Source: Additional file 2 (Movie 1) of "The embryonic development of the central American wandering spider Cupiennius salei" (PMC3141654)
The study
The authors describe the normal embryonic development of the spider Cupiennius salei and define numbered stages, using live imaging, scanning electron microscopy and nuclear staining of fixed embryos.

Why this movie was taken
It is part of the live-embryo description of early development. Untreated living eggs lie under Voltalef oil at about 20 °C and are filmed by light microscopy, with no fluorescent marker. Each image combines the sharp areas of several focal levels. The caption counts four embryos; some others are cut off at the edges. Embryo 1 is top left, embryo 2 top centre. The movie starts at early stage 2 (blastoderm stage); in early frames the whitish material at the egg surface is periplasm, the cytoplasm around the nuclei. Eggs are roughly 1.2 mm across; there is no scale bar. The printed counter (0 to 995) appears to be the original frame number, at 6 min per frame, about 99.5 h in all; this file has 499 frames, so about two counts per file frame.

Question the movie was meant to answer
What changes and cell movements can be seen in the living egg during early development, and where and when do they occur?

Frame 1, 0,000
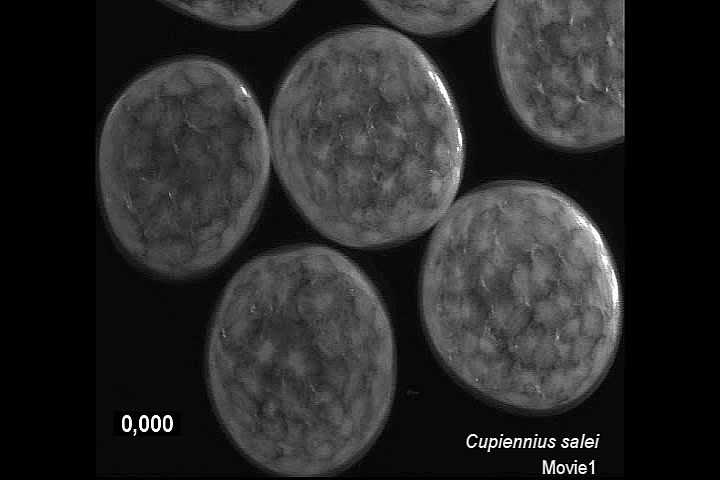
Each egg is a single spider embryo, a large yolk mass inside a thin envelope, with the future embryo confined to a thin layer at the surface. In spiders, the first nuclei divide deep in the yolk and move outward, each in an island of cytoplasm; such a nucleus with its cytoplasm is an energid. At the surface they form the blastoderm. In other spiders, blastoderm cells then gather on one side as a germ disc, and a small cell group, the cumulus, migrates from its centre toward the rim, breaking radial symmetry and setting the dorsal side. The film follows untreated eggs for about four days to see when and where such movements occur here.

The embryos are now at early blastoderm stage. Pale, soft-edged patches, probably periplasm around surface nuclei, lie across the visible face of each egg with darker yolk between them. The close-up shows them broad and irregularly spaced, so the cytoplasm does not yet form an even sheet. Nuclei and cell borders cannot yet be resolved, and some mottling may be yolk beneath. No embryo shows a germ disc or cumulus on the side we see, so no axis is yet visible, though the hidden side is unknown.

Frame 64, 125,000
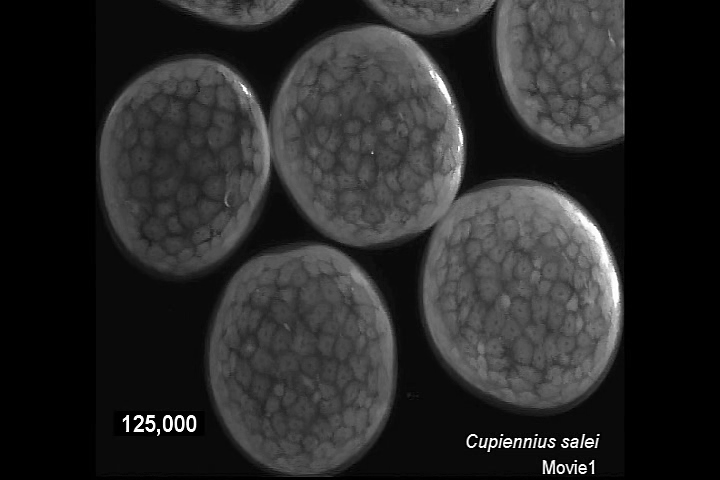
Over about 12.5 hours, the blastoderm organizes into an orderly surface layer. The hazy periplasm patches become compact, mostly polygonal territories with sharp dark borders across the visible face of every embryo. Most of this happens in the first eight hours or so; the pattern then changes little, and the embryos do not sharpen in exact step.

Many territories now hold a small dark central spot, probably the nucleus or the clear zone around it, which fits one energid per territory. Cytoplasm probably gathers around each nucleus as neighbours space themselves out, perhaps through microtubules and the actin-rich cortex. The territories become smaller and more numerous, and division is at least part of the reason: in the lower-right embryo, about three hours in, one pale territory appears to pinch into two compact ones lying side by side. Whether the borders are complete cell membranes or yolk-filled gaps is unclear.

Territories still cover the whole visible face, with no germ disc or cumulus there.

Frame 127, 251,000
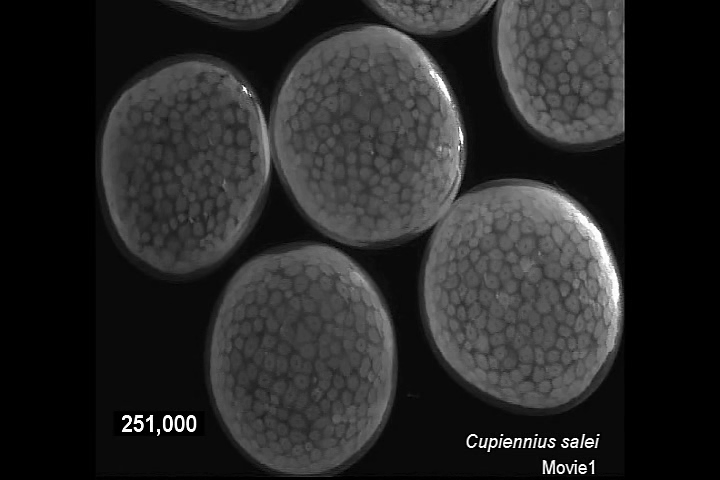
The blastoderm is gaining cells by division. Over about 12.6 hours, large territories give way to smaller, more numerous ones in every embryo. In the lower-right embryo single cells can be watched dividing: the dark central spot lengthens, and within about half an hour the cell becomes two compact, paler daughters side by side, which later enlarge and darken. Neighbours divide at different times, some in local groups, so divisions are not synchronous; asynchronous division also builds the regular blastoderm in a tarantula (PMC7128004). A few pale cells persist for hours without dividing, so paleness alone does not mark division. Spindles themselves cannot be seen.

Embryo 1 keeps most of its large cells until about 22 hours, then replaces them within roughly three hours with small, rounded cells separated by broad dark gaps, so cell contact there still looks incomplete.

Late in the interval, mainly its last few hours, the embryos also draw in from their envelopes, leaving a widening dark rim, clearest around embryo 1. In other spiders the embryo contracts at about this stage and the perivitelline space appears (PMC7128004, PMC4982120), so the surface layer is probably contracting and expelling fluid, though the force is not visible.

Small cells remain spread across the visible face, with no distinct germ disc or cumulus.

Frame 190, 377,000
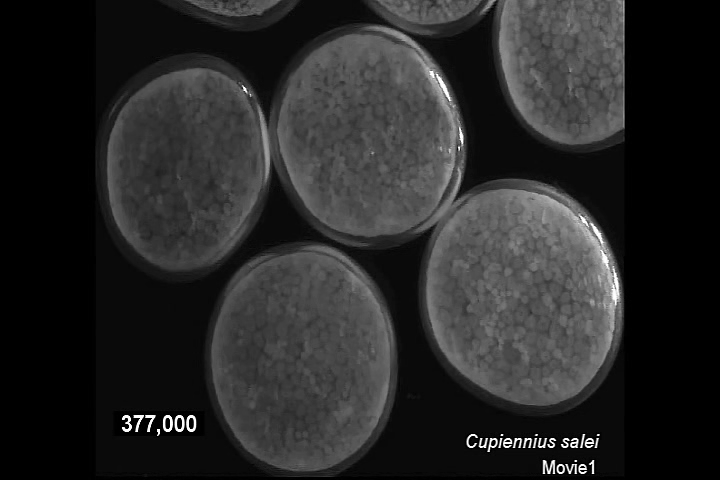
The blastoderm is becoming a more crowded, more closely packed layer while each embryo shrinks further inside its envelope. The dark gaps between cells narrow, and the polygonal mosaic gives way to small, rounded, irregular cells. Embryo 2 loses its clear mosaic about five to six hours in, whereas its lower-right neighbour keeps distinct polygons until near the end, so the embryos follow the same course at different times. Compact pale cells, scattered or clustered, still come and go, which fits continued local division. Cells rising out of the layer could look similar.

The perivitelline space widens around every embryo, in embryo 2 mostly over the first six hours. Contraction would press cells together, but the visible area falls only modestly, so division probably accounts for most of the smaller cell size. The surface layer may be contracting and expelling fluid, though that remains a guess. Blurred borders could mean closer contacts or cells overlapping in depth.

No convincing germ disc or cumulus is visible; the patchy brightness has no clear edge.

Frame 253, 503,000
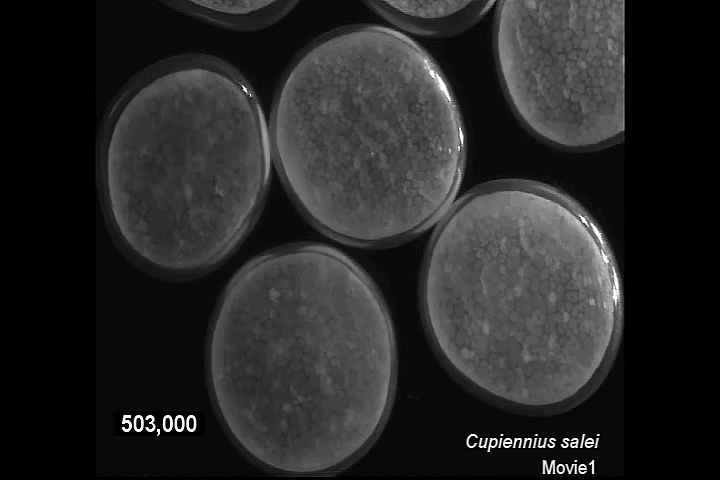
The blastoderm keeps dividing into smaller cells and closing its gaps, while the shrinkage of the embryos has largely stopped. Each outline and its perivitelline space change little over these 12.6 hours, so contraction can no longer explain the finer texture, and continued division is the better candidate. In the lower-right embryo the rounded cells separated by dark gaps give way to a flatter, closer-fitting layer, with only scattered pale cells standing out. Embryo 1 and the bottom embryo become smoother still, as expected if neighbouring cells make closer contact, though lost contrast could contribute.

Embryo 2 shows small outlined cells again from the middle of the interval, so its earlier loss of mosaic was not a lasting change. Its pale clusters shift place from hour to hour, probably through local division or cells bulging outward.

In the lower-right and bottom embryos the whole visible cell layer drifts together, by about 0.05 mm and in a different direction in each. This could be coordinated cell movement or the embryo turning inside its envelope; the surface alone cannot separate the two.

No stable dense region or cleared area stands out, so no germ disc or cumulus is evident on the visible side.

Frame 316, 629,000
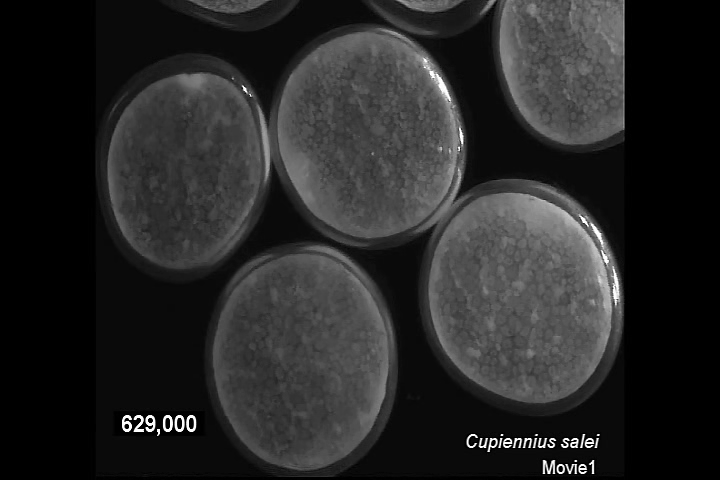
The embryos begin to build a local thickening on one side, the first lasting asymmetry in this movie. In embryo 1 a whitish patch emerges at one pole within the first two hours and brightens steadily through the interval. Unlike the earlier pale clusters, it stays in place. Densely packed or stacked cells would hide the dark yolk this way, so this is probably the primary thickening, a white cell accumulation described in many spiders (PMC7128004), seen nearly edge-on. Ingressing cells are possible, but none can be resolved. Cells across embryo 1's face meanwhile drift toward that pole by about 0.05 mm, either moving toward the thickening or carried by a turn of the whole embryo.

Late in the interval, embryo 2 gains a smooth pale area along one flank, the bottom embryo's flank brightens and its outline there becomes uneven, and in the lower-right embryo outlined cells increasingly give way to a smooth, pale cap; glancing light could add to that cap. The differing positions fit randomly oriented eggs.

Elsewhere, cells remain outlined. In the lower-right embryo borders sharpen again, so the closer-fitting layer noted earlier was not a lasting state. No cumulus migration is visible.

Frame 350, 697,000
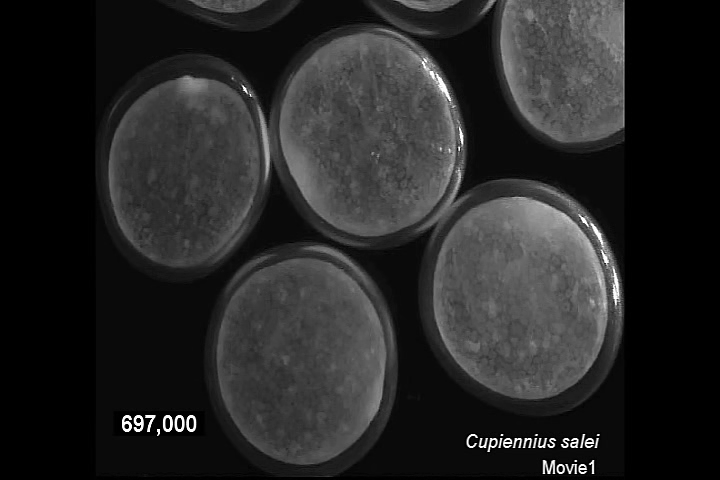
The embryos are strengthening their one-sided thickenings. In embryo 1 the whitish polar patch stays in place, brightens and ends as a small bump above the outline, so the tissue there is probably piling up. In other spiders a primary thickening like this marks the site where cells move inward, and it can form an indentation there (PMC5574703); that fits here, but no ingressing cells can be resolved. Embryo 2's pale flank persists and flattens into a slight dent, and the bottom embryo's dented flank brightens into a pale strip. These lasting, differently oriented patches make glancing light a weaker explanation.

In the bottom and lower-right embryos the visible cell layer drifts toward the thickened side by at least 0.05 mm. Cells may be converging on it, although a turn of the whole embryo would look similar. In the lower-right embryo the pale cap stays and its lower edge blurs as cell outlines fade across the centre, mostly late; packing, spreading or lost sharpness could each contribute.

Shrinkage resumes in earnest, clearest in the lower-right and bottom embryos, whose visible area falls by roughly 8% in under seven hours, more than they lost in the whole earlier phase. The earlier halt was only a pause. No cumulus migration is visible.

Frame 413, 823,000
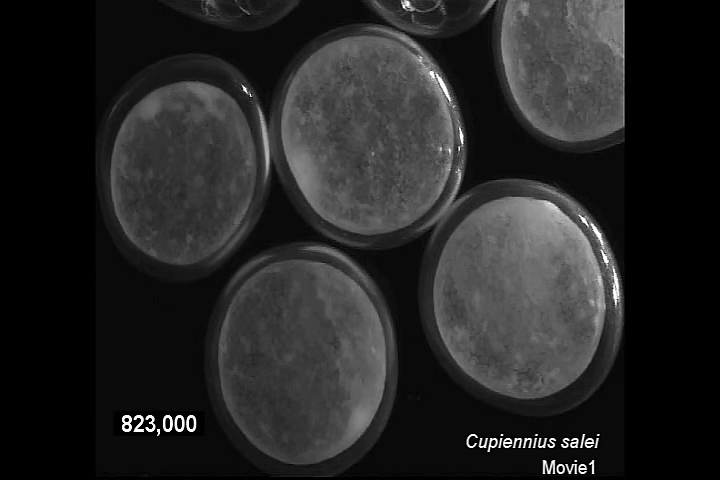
The embryos spread their thickenings into broader pale sheets, and a cumulus probably sets off in at least one of them. In embryo 1 the polar bump widens, then sinks flush with the outline by about eight hours, and pale tissue spreads over the pole. From about 78 hours the cap separates into brighter patches on either side, and the left one becomes compact and moves steadily down the flank, by about 0.1 mm in the last three to four hours. The surface below it barely moves, so this is not the whole embryo turning. A compact group leaving the thickening fits the cumulus.

In the bottom embryo the pale strip widens, and in the last four hours or so gains an irregular edge against darker yolk. The brightest spot within it leaves the outline from about 76 hours and shifts slowly inward, by about 0.1 mm along the surface, while the flattened flank rounds out. Embryo 2's pale flank condenses into a brighter patch.

In this species a germ disc first becomes distinct when gastrulating cells invade one half of the egg (PMC7128004). The pale sheets are therefore more likely cells spreading out from the thickening, probably beneath the surface, than surface cells gathering, although depth cannot be seen.

The lower-right embryo's cap brightens as cell outlines fade late across most of its face, perhaps through stretching or reduced sharpness.

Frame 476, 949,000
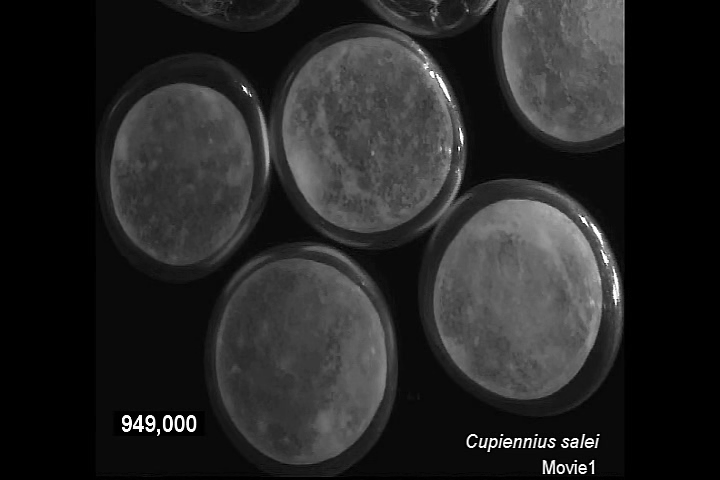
The embryos are breaking their radial symmetry, as a compact thickening, probably the cumulus, travels steadily across the surface. In embryo 1 it slides down the flank by a little under 0.3 mm, becoming longer and fainter in the last few hours. The bottom embryo's spot covers a similar distance along the surface, moving inward toward the edge of the pale sheet, and becomes uneven. Both average roughly 20 µm per hour. Neither simply rides on a turning embryo, because for the first half of the interval the surrounding surface stays almost still or drifts differently. In the lower-right embryo, from about 91 hours, a compact bright spot also advances within the front of the pale cap, faster than the downward drift of the whole visible surface, so it may be a third cumulus.

In other spiders the cumulus moves beneath the surface epithelium and signals dorsal fate through the BMP ligand Dpp (PMC5574703); neither depth nor signalling is visible here.

Pale tissue also spreads: in embryo 1 it reaches roughly halfway down the face. This fits internalized cells filling one half of the egg up to an equator, as described for this species (PMC7128004). Embryo 2's pale flank broadens and gains an irregular strip, and the lower-right embryo's cap develops a clearer edge.

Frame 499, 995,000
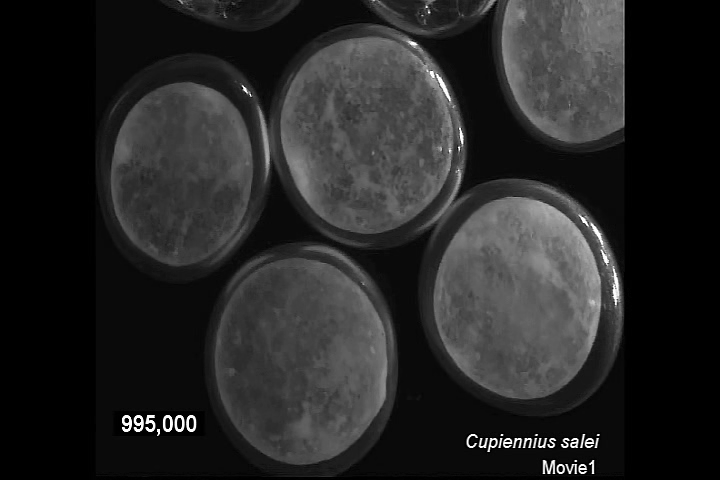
The embryos keep moving a compact thickening across the pale half as the film ends. In the bottom embryo the brighter patch shifts about 0.13 mm further inward over 4.6 hours, slightly faster than before and several times faster than the surface drifting around it, and becomes irregular. This supports a migrating cumulus. In embryo 1 the flank patch has almost stopped, close to the border between pale tissue and darker yolk. In a tarantula the cumulus migrates only until it reaches the equator (PMC7128004), so this may be arrival rather than failed migration; the patch also sits at the outline, where movement toward the far side would be hidden.

In the lower-right embryo the pale cap's front advances toward the centre as an oblique band with a compact bright spot in it. That spot moves about 0.12 mm, but the whole visible surface drifts the same way, accounting for perhaps half of this. Dark spots multiply in the tissue behind the band, and behind the bottom embryo's patch too. Cells there may be thinning or separating, exposing yolk. In other spiders the disc opens once the cumulus reaches its rim (PMC5574703), but no clear opening is visible here.

The bottom embryo's flank flattens beside a bright edge, perhaps from local tension or thickening. Embryo 2 keeps its pale flank and strip. No germ band or segments are visible.

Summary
Each spider embryo builds a cell layer over its yolk, then makes that layer one-sided. At 0 h pale cytoplasm lies in soft, irregular patches. By about 12.5 h it forms polygonal territories, many with a probable nucleus. From 12.5 to about 50 h these are replaced by smaller, closer-packed cells; single divisions can be watched up to about 25 h and are not synchronous. The embryos meanwhile shrink from their envelopes in two phases, at about 20–38 h and again from about 60 h, opening a perivitelline space. The second phase is the larger in the bottom and lower-right embryos.

From about 52 h in embryo 1, and 60 h in others, lasting pale patches appear at a pole or flank, probably the primary thickening. Between 70 and 82 h embryo 1's polar bump flattens, and pale sheets spread there and in the bottom embryo. These are probably gastrulating cells moving out from the thickening; in this species that spread is what first makes a germ disc distinct (PMC7128004). From about 76–78 h a compact thickening leaves the primary site in the bottom embryo and embryo 1 and crosses the surface at roughly 20 µm per hour, as a migrating cumulus would. A similar spot advances in the lower-right embryo from about 91 h. In other spiders the cumulus signals dorsal fate through Dpp (PMC5574703); nothing here shows signalling. No germ band has formed by 99.5 h.

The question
The movie answers the question largely, for the visible side. It clearly shows periplasm becoming a regular mosaic (counter 0 to 125), cells dividing and becoming smaller and more numerous (125 to 503), and embryos withdrawing from their envelopes (from about 200 and again from about 600). One-sided whitening is clear in embryo 1 before 629, and broader pale sheets by 823. Movement of a thickening is best supported in the bottom embryo (about 760 to 995) and embryo 1 (about 785 to 949, then nearly stopping at the border of the pale tissue). In the lower-right embryo a drift of the whole surface accounts for part of it. Drifts of the cell layer toward the thickened side, from about 400 on, could be cell movement or turning embryos. Ingression, packing and depth remain inferences. Eggs lie in different orientations, and the hidden side could hold earlier events.

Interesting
1. The embryos shrink while their envelopes keep their size. Embryo 1's visible area falls by roughly 30% and the others' by about 15%, so fluid probably leaves the yolk mass, perhaps through contraction or ion transport. The shrinkage is certain, the cause unknown. Myosin or ion-pump inhibitors, with volume measured in three dimensions, would test this.

2. Divisions are patchy rather than synchronous. From 12.5 to 25 h cells split into pairs of compact, pale daughters in local groups, and embryo 1 divides mostly at about 22–25 h, later than the lower-right embryo. Some pale cells persist for hours without dividing, so later pale clusters, up to 50 h, need not all be divisions. Local timing or signals between neighbours could set the pattern. Live imaging of a nuclear histone marker would show it.

3. Two cut-off eggs at the top edge break down abruptly. Each pale embryo swells or shifts toward its envelope and within about an hour is replaced by a dark interior with bright strands, one at about 77 h and the other at about 81 h. Such speed suggests rupture or collapse rather than development, perhaps after damage or drying. I am fairly confident of a collapse but not of its cause, since most of each egg is out of view. Filming whole eggs and following survival to hatching would help.

